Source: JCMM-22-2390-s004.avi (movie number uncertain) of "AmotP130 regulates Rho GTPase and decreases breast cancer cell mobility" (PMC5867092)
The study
The authors change the level of AmotP130, the long isoform of angiomotin that can associate with F-actin. They use lentivirus to knock it down in MCF7 cells (MCF7-sh) or overexpress it in MDA-MB-231 cells (MM231 OE), and compare cell shape, adhesion and movement with the parent cells.

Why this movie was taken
It is one of four live-cell movies recording protrusions (pseudopodia) and movement of single cells. Neither the file nor its frames say which of the four lines (MCF7, MCF7-sh, MM231, MM231 OE) is shown. Single greyscale panel of sparsely seeded cells in a culture dish, apparently phase contrast, with no fluorescent marker; 20× magnification. One image every 15 min; the paper states 24 h of recording, but the printed clock (upper right) in this file runs from 0 to about 7.5 h. Scale bar 50 µm.

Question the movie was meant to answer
Do the cells form pseudopodia, when and where on the cell, and how do the cells change shape and position over time?

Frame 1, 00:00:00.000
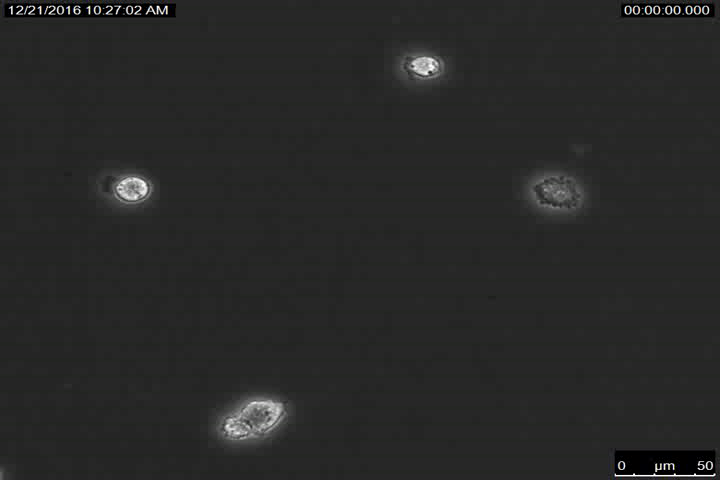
These are human breast cancer cells, seeded so sparsely that each must attach and move largely without neighbours. In adherent cells generally, actin polymerisation pushes the membrane out as lamellipodia or filopodia, integrins anchor those protrusions to the dish, and myosin contraction pulls the body along. Blebs instead form when internal pressure lifts membrane off the cortex. AmotP130 can associate with F-actin, so changing its level could alter where protrusions form, how long they last and whether they move the cell. The line is not identified, so this movie alone cannot say which way AmotP130 acts.

At the start the cells are poorly spread and show no long pseudopodia or clear front-rear axis. Two single cells are compact and phase-bright, about 16–20 µm across, as expected of thick, weakly attached bodies; each has a small dark fringe on one side, possibly an early protrusion or blebs. A third is darker and somewhat wider, with a ragged, knobbly margin. It may be flatter and starting to spread, or blebbing, or unhealthy; later shape changes should help to decide. The remaining object has a large and a small lobe, probably two cells in contact, though unequal division or a large bleb is possible. Rounding probably reflects recent seeding, but weak adhesion would look the same.

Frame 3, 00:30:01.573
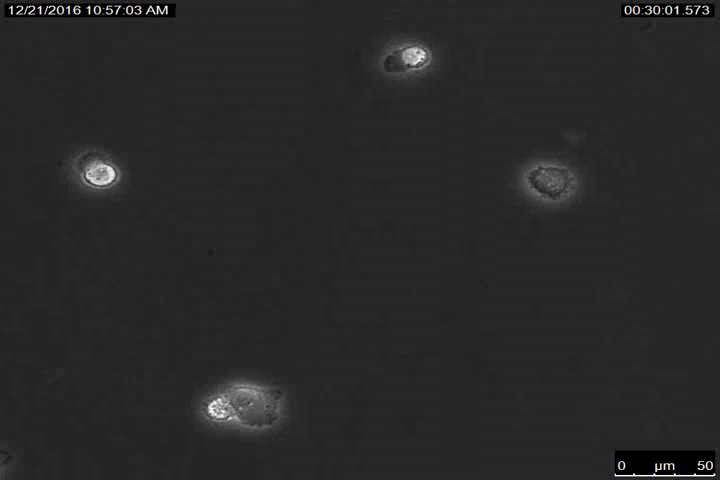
The cells are starting to attach and polarise, each at its own pace. In the pair, the larger cell flattens steadily: it loses its bright thickness, widens to about 28 µm and gains a ragged, angular margin, consistent with actin-driven spreading onto new integrin contacts. Its neighbour stays round and bright behind a persistent boundary, which favours two cells in contact over a bleb.

The left single cell keeps a dark, thin pseudopod while its rounded body moves about 12 µm toward that side, measured against debris because the whole field shifts. The pseudopod then lies at a different angle, so polarity is not yet fixed. The upper cell, with only a narrow fringe at 15 min, puts out a broad lobe roughly 10 µm long by 30 min, but its body barely moves. Both lobes are probably lamellipodial, although a large bleb remains possible for the newer one.

The ragged right-hand cell stays in place with a fringed edge; spreading versus poor health remains unsettled.

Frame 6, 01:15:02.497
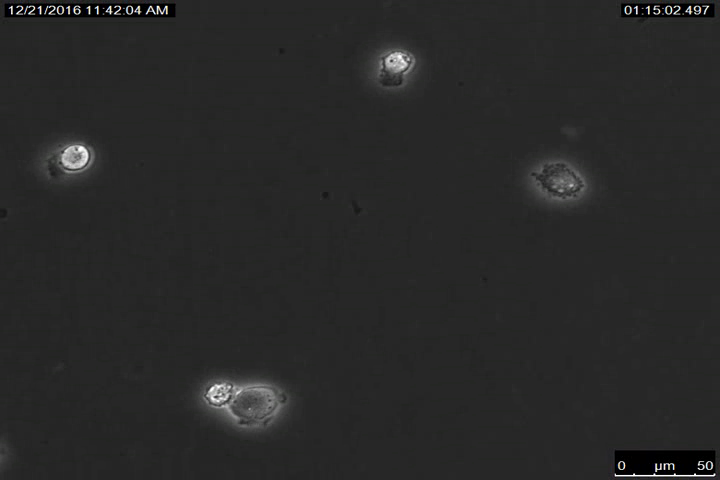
The two rounded single cells now move behind their pseudopodia, so protrusion is being turned into travel. The left cell advances steadily, about 5 µm every 15 min (roughly 14 µm in all), always with its dark lobe on the leading side. That lobe swings around the margin as the cell goes, so the front is kept but its direction is not fixed. The upper cell's lobe shrinks to a ragged fringe, re-extends on a narrow neck, then broadens again, while the body shifts about 9 µm toward that side. Its jagged edge and repeated remodelling favour actin-driven protrusion over a single bleb, probably with myosin pulling the body after it.

In the pair, the larger cell's spreading was not steady: it draws in to a smooth oval with a few small knobs. Its bright partner pivots around it, supporting two cells in contact.

The right-hand cell smooths its margin, then becomes knobbly and elongated. This reversibility suggests an active cortex, but blebbing or stress remains possible.

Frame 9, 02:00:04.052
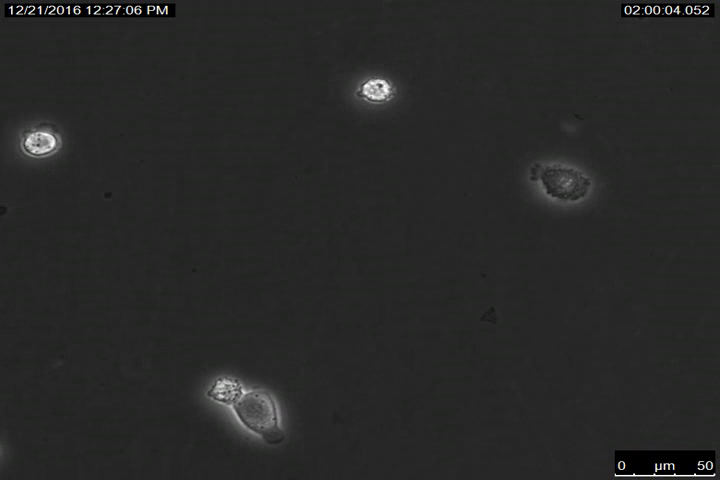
The larger cell of the pair has settled on one polarity axis. Its several small knobs give way to two corners, then to a single dark lobe pointing away from its partner, which persists for at least 15 min while the body narrows into a teardrop about 30 µm long. The cell barely travels and the partners stay joined. Contact may be suppressing protrusion on the shared side, as in contact inhibition of locomotion elsewhere.

The single cells show that a large, lasting lobe is not needed for movement, qualifying my earlier link. The upper cell retracts its lobe to small nubs, yet its body moves about 19 µm roughly that way, accelerating as it rounds. The left cell loses its front by 1:30 yet still shifts about 6 µm. It moves about 10 µm more by 1:45, when it protrudes at both ends, then about 7 µm toward the larger protrusion. Contraction onto short-lived adhesions is probable; their different directions argue against uniform drift, though not against weak attachment.

The right-hand cell smooths its body and at 1:30 puts out a flat skirt with a dark lip about 11 µm wide, probably a lamellipodium. The lip is gone by 1:45 and knobs return with little travel: the edge can protrude, but too briefly to yield traction.

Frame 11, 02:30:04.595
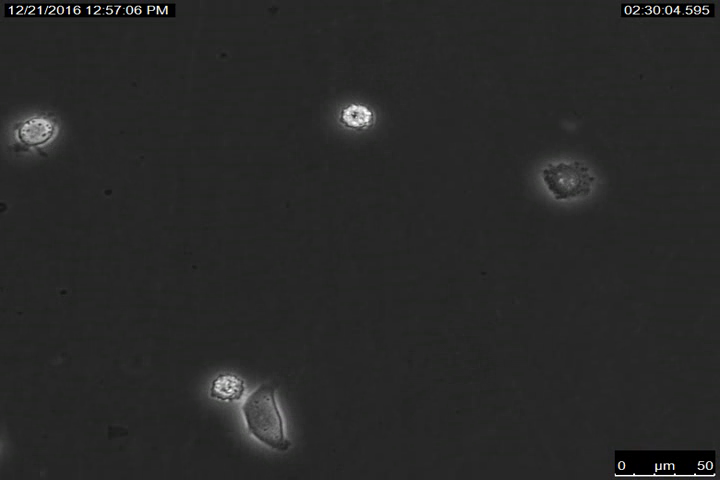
The larger cell of the pair is loosening from its partner and trading its single front for two adhesive ends. Its dark distal lobe persists for another 15 min. The cell then flattens into an angular body about 32 µm long, with a small tip where the lobe was and a new corner near the partner. One side is drawn in between them, probably under actomyosin tension between anchored points. The body shifts about 6 µm away while the round, knobbly partner stays put, and the contact is now very narrow or lost. A corner on that side fits release from contact suppression, but weakens the idea of one settled axis.

The upper cell moves about 18 µm, faster in the second half. A fringe forms on its leading side before the larger step, then shrinks to nubs, so a modest, brief front may suffice.

The left cell moves only about 5 µm, then dims, probably flattening, and extends two thin processes rearward.

The right-hand cell reabsorbs its knob cluster and remains in place.

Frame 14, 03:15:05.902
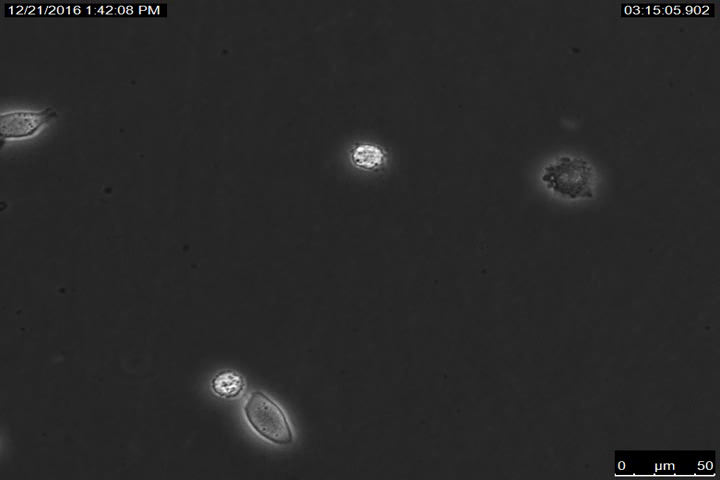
The left cell has repolarised into a spindle and is travelling. By 2:45 it thins, with dark processes at opposite ends. The left-hand process then branches and the body shifts toward it, partly leaving view, while the frayed opposite tip barely moves between 3:00 and 3:15, like an anchored tail. The processes I called rearward at 2:30 therefore marked the new front.

The upper cell ties a large lobe to movement again. At 2:45 it spreads a dark lobe, about 9 by 12 µm, on its leading side; by 3:00 this is a small fringe, with knobs behind, and by 3:15 the cell is round. Steps of about 7, 5 and 11 µm give 21 µm net, the longest while rounding. This fits brief actin-driven extension followed by myosin contraction over weak adhesions.

In the pair, the larger cell's distal lobe regrows, then disappears, leaving a smooth 34 µm spindle. A narrow gap now separates the partners, yet neither travels.

The right-hand cell's knobs return without displacement, again fitting blebbing or stress better than productive protrusion.

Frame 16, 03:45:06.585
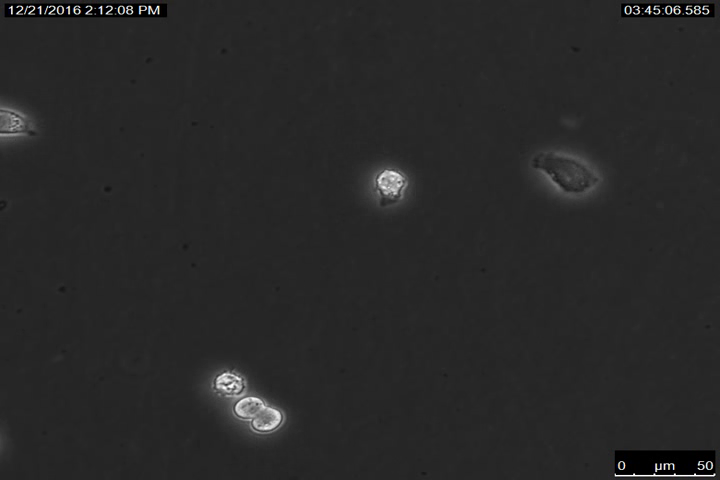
The larger cell of the pair divides. By 3:30 its spindle-shaped body has pulled in to a smooth, bright sphere about 18 µm across, and by 3:45 a deep furrow separates two similar daughters. This fits mitotic rounding, in which cells release adhesions and stiffen their cortex, followed by actomyosin-ring cytokinesis; chromosomes are not visible. The daughters lie within roughly 20° of the mother's former long axis, as in other cells where earlier shape guides spindle orientation. Its lobe loss by 3:15, which I treated as migratory remodelling, may have been the start of mitotic retraction.

The right-hand cell reabsorbs most of its knobs and stretches into a flat spindle about 34 µm long, with a blunt lobe at one end. It can therefore spread and polarise, which weakens the poor-health reading, though it barely travels.

The upper cell moves about 18 µm behind a leading lobe that swings as its path turns. The left cell's tail, still held at 3:30, shifts about 12 µm by 3:45, consistent with rear release.

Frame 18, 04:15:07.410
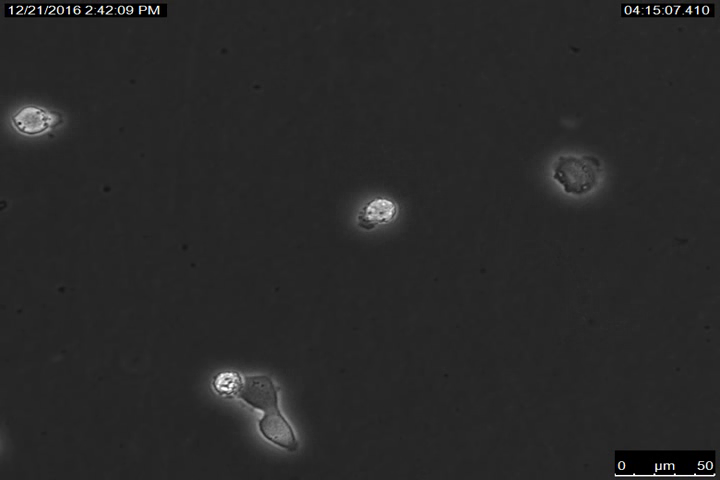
The two daughters leave mitosis at different speeds. By 4:00 both are slightly less bright, about 17 µm apart between centres, with small knobs mainly toward their outer poles. By 4:15 the upper daughter has flattened and abuts the rounded partner, while her distal sister is still thick, more than twice as bright above background, and only tapers away from her. Re-adhesion is therefore not synchronised in sisters. A narrow waist still joins them, possibly a midbody bridge, so abscission cannot be confirmed. The pair has swung about 30° from the division axis, probably through this uneven new adhesion.

The left cell gives up its travelling spindle: its former tail broadens, and the body re-enters view and rounds up by 4:15. This could be a swap of front and rear, or mitotic retraction like that of the mother in the pair; it has not yet divided, so the two cannot be separated here.

The upper cell extends a necked lobe about 11 µm wide while moving 5 µm, then advances 12 µm toward it as the lobe shrinks, again fitting extension followed by contraction.

The right-hand cell loses its spindle shape by 4:15, withdrawing its blunt end about 10 µm and becoming ragged, so that polarity was transient. The branched structure near it at 4:00 is probably drifting debris.

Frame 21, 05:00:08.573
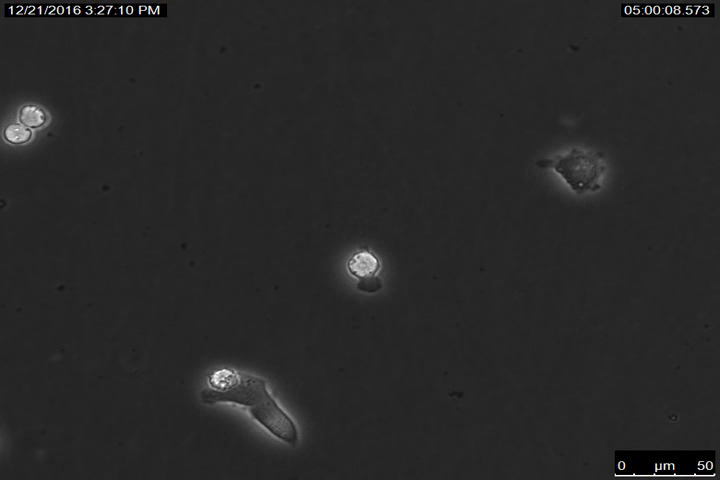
The left cell divides, so its rounding at 4:15 was probably already mitotic retraction. It loses its remaining front to become a smooth sphere about 17 µm across by 4:30, keeps that shape at 4:45, and is two similar touching daughters by 5:00. Their axis lies roughly 45° off its earlier travel axis, so shape guides division less clearly here.

The upper cell moves about 28 µm net. At 4:45 it rebuilds a dark lobe; by 5:00 its body sits about where that lobe was, with a new lobe ahead. This is strong evidence for a protrude-and-pull cycle.

The upper earlier daughter extends along or under the rounded partner, with a dark tip emerging beyond it by 4:45, which weakens contact suppression. Her distal sister stays thick until 4:45 and only then dims and elongates, over an hour after furrowing. The waist broadens at 5:00, but a notch and a step in brightness still mark the border, suggesting renewed cell–cell contact; abscission remains unresolved. The partner, still round after 5 h, is probably poorly adherent or unhealthy.

The right-hand cell spreads smoothly into a tapered, then triangular shape, but is knobbly again by 5:00, without travelling.

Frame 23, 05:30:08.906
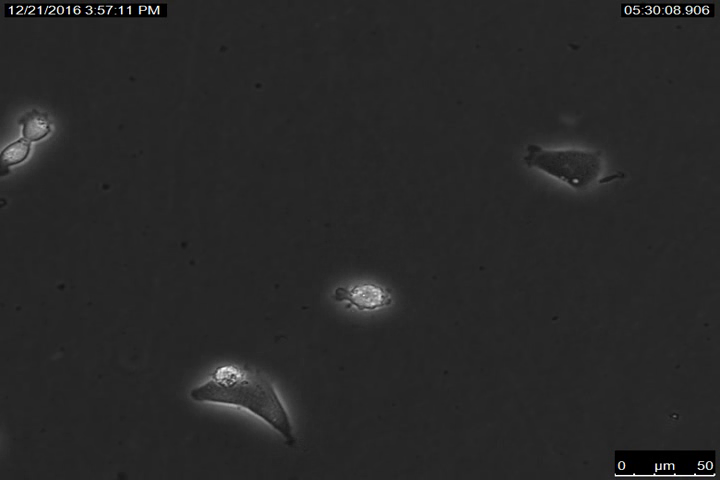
The left cell's daughters are re-adhering after mitosis, like the first pair. Over 30 min they lose brightness, move from about 12 to 17 µm apart between centres, and form lobes or ragged edges at their outer poles. A narrow waist still joins them. Traction from opposite fronts is probably separating them.

The earlier sisters flatten into one crescent about 55 µm long. At 5:15 a thin line still crosses it where the waist had been; by 5:30 no border can be seen. The concave edge and pointed distal tip suggest tension between anchored ends. The line so late after furrowing favours two sisters in tight overlap; cytokinetic failure with furrow regression stays possible, since nuclei cannot be resolved.

The upper cell moves about 12 µm, again to roughly where its lobe had been. By 5:30 it moves about 6 µm more after only a fringe was present, and a new necked lobe points well to one side of that step. The front can thus be rebuilt, and reoriented, within 15 min.

The right-hand cell reabsorbs its knobs and flattens into a triangle about 36 µm long, its tip advancing while its body shifts only a few micrometres. The dark rod, about 10 µm clear of its rear at 5:15 and touching it by 5:30, is probably drifting debris.

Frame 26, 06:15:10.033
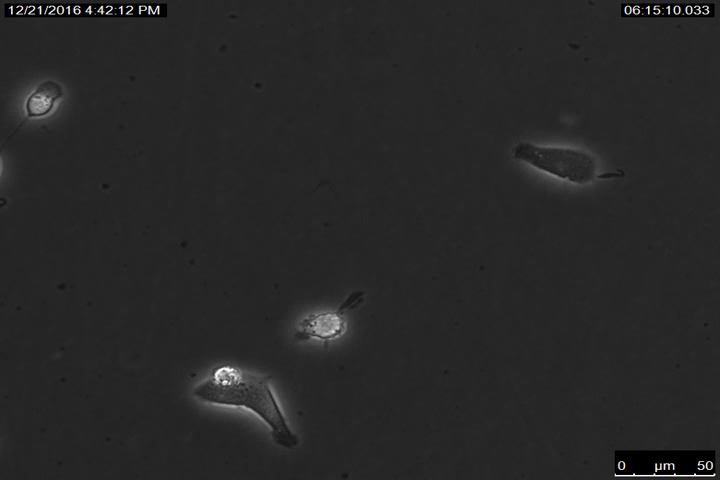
The left cell's daughters are migrating apart, showing how opposing traction can stretch the link left by division. The visible daughter first widens its outer lobe into a fan while its rear is drawn into a tapered neck, its body moving only about 3 µm by 6:00. It then shortens and advances about 10 µm, leaving a thread at least 20 µm long toward its sister. This may be the midbody bridge or a retraction fibre; separation is not confirmed.

The upper cell travels about 26 µm toward the pair, led by a small lobe. By 6:15 a split process about 15 µm long trails where its rear fringes had been, probably stretched from lingering adhesions.

The fused-looking sisters stay continuous, but their distal tip broadens into a lobe as the arm behind it narrows, probably under tension.

The right-hand cell lengthens to about 40 µm and keeps one leading tip for 45 min, its most lasting polarity, yet barely travels. The rod that reached its rear by 5:30 now lies still there, so it is probably debris that drifted in and stuck, not a tail made by the cell.

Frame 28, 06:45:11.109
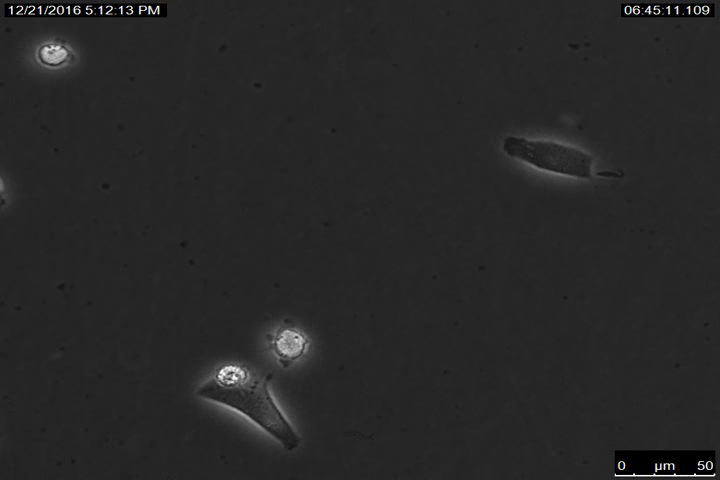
The left cell's daughters now appear to be fully apart. The visible daughter shifts about 9 µm by 6:30, its thread and outer fan gone and knobs on the side toward its sister. It then travels about 20 µm away as a nearly round body with only thin fringes. Losing the tether, whether by abscission or by release of a retraction fibre, probably freed it. A link too thin to resolve remains possible.

The upper cell frees its split trailing process by 6:30 while keeping a leading lobe, moving about 11 µm. It moves another 10 µm while rounding up, leaving small knobs on several sides. This fits rear release and contraction, though early mitotic rounding is possible.

The fused-looking sisters withdraw the corner facing the upper cell, then rebuild it by 6:45 as the distal lobe tapers; its ends stay roughly anchored.

The right-hand cell's tip advances about 7 µm over a nearly fixed rear, stretching it to about 46 µm. Failed rear release, rather than failed protrusion, now best explains its poor travel.

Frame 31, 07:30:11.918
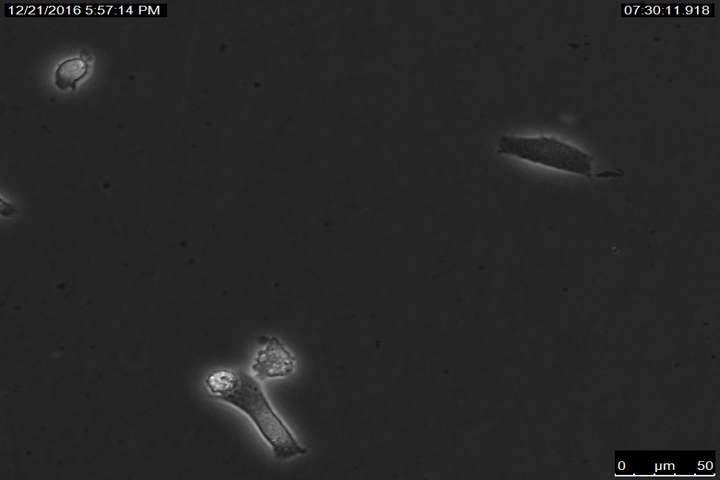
The upper cell switches from a compact, migrating body to a spreading one. It bristles with knobs around its margin and moves only about 6 µm by 7:15. It then dims and flattens into a ragged polygon about 22 µm wide, shifting a further 9 µm against the crescent-shaped cell. Respreading as one body, without a furrow, argues against the mitotic rounding I considered at 6:45. The knobs may be blebs later replaced by actin-driven edges.

The crescent withdraws both corners beside the round partner, leaving a bar with one spread, spiky distal foot. Its distal part thickens and brightens while the part beside the partner stays thin and granular, meeting it at a fairly sharp step by 7:30. This suits two overlapping sisters, or one cell contracting unevenly. Tension is probably now borne along a single axis. The partner shifts about 6 µm with this end, so it may be carried passively.

The left cell's visible daughter turns by roughly 80° and moves about 15 µm, with a broad fringe on its leading side at 7:00. By 7:15 dark lobes lie at its former rear, and by 7:30 it has backed about 4 µm into them: a real swap of front and rear. Its probable sister stays partly in view.

The right-hand cell's tip gains only about 2 µm over a fixed rear, as if adhesion and tension balance.

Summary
These breast cancer cells cycle between attaching, extending pseudopodia, contracting and rounding, at different paces in one dish. Poorly spread at first, they show lobes by 0:30, probably actin-driven. The upper cell stays compact and repeatedly extends a lobe, then moves to about where it was (4:00–5:15), probably by myosin contraction over weak adhesions. It ends roughly 180–200 µm from its start after correction for field shift, flattening beside the crescent at 7:30. The right-hand cell alternates between knobby and smooth, then stretches into a spindle about 46 µm long (6:45) over a nearly fixed rear, with little net travel. Two cells round up and divide, one seen as daughters by 3:45, the other by 5:00. Three daughters start to flatten or protrude within about 30 min; the first pair's distal daughter stays thick until about 5:00. The first sisters come to look like one crescent (5:30), then a bar (7:30); the second lose their visible link by 6:30. The bright partner stays round throughout.

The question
The movie answers it partly. The cells do form pseudopodia: small fringes at 0:00, clear lobes by 0:30, and repeated formation and loss, often within 15–30 min. Lobes commonly lie on the leading side (upper cell, 3:45 and 4:45), away from a neighbour (pair, 2:00), or at the outer poles of new daughters (4:00–4:15, 5:30). Protrusion and travel are only loosely coupled: the upper cell moved at 2:00 with mere nubs, while the right-hand cell kept a front from 5:15 to 7:30 yet barely travelled. Some knobs may be blebs. With few cells, 7.5 h and no line identity, it cannot show what AmotP130 does.

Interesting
1. The first sisters lost their visible border between 5:15, when a thin line still crossed the waist, and 5:30. From 7:00 the distal part again looked thicker than the rest. Tight overlap of two cells is somewhat more likely than furrow regression into a binucleate cell; confidence is low. Nuclear and membrane markers would decide; binucleation could then be counted in all four lines.

2. The compact cell travelled far and the flattest hardly moved, suggesting that strong adhesion with poor rear release limits migration. The contrast is clear, but it rests on single cells and the cause is a guess. Tests: label paxillin, measure traction, vary matrix density, and lower contractility with a ROCK inhibitor.

3. Both daughter pairs first formed protrusions mainly at their outer poles. In other cells the actomyosin cortex is lost from the poles at mitotic exit (PMC8490981), and daughters respread along retraction fibres into the mother's footprint (PMC7614879). The pattern is moderately sure, from two divisions; which mechanism acts here is unknown. Tests: image F-actin and retraction fibres through cytokinesis, comparing daughters left touching with daughters separated early by cutting the bridge.

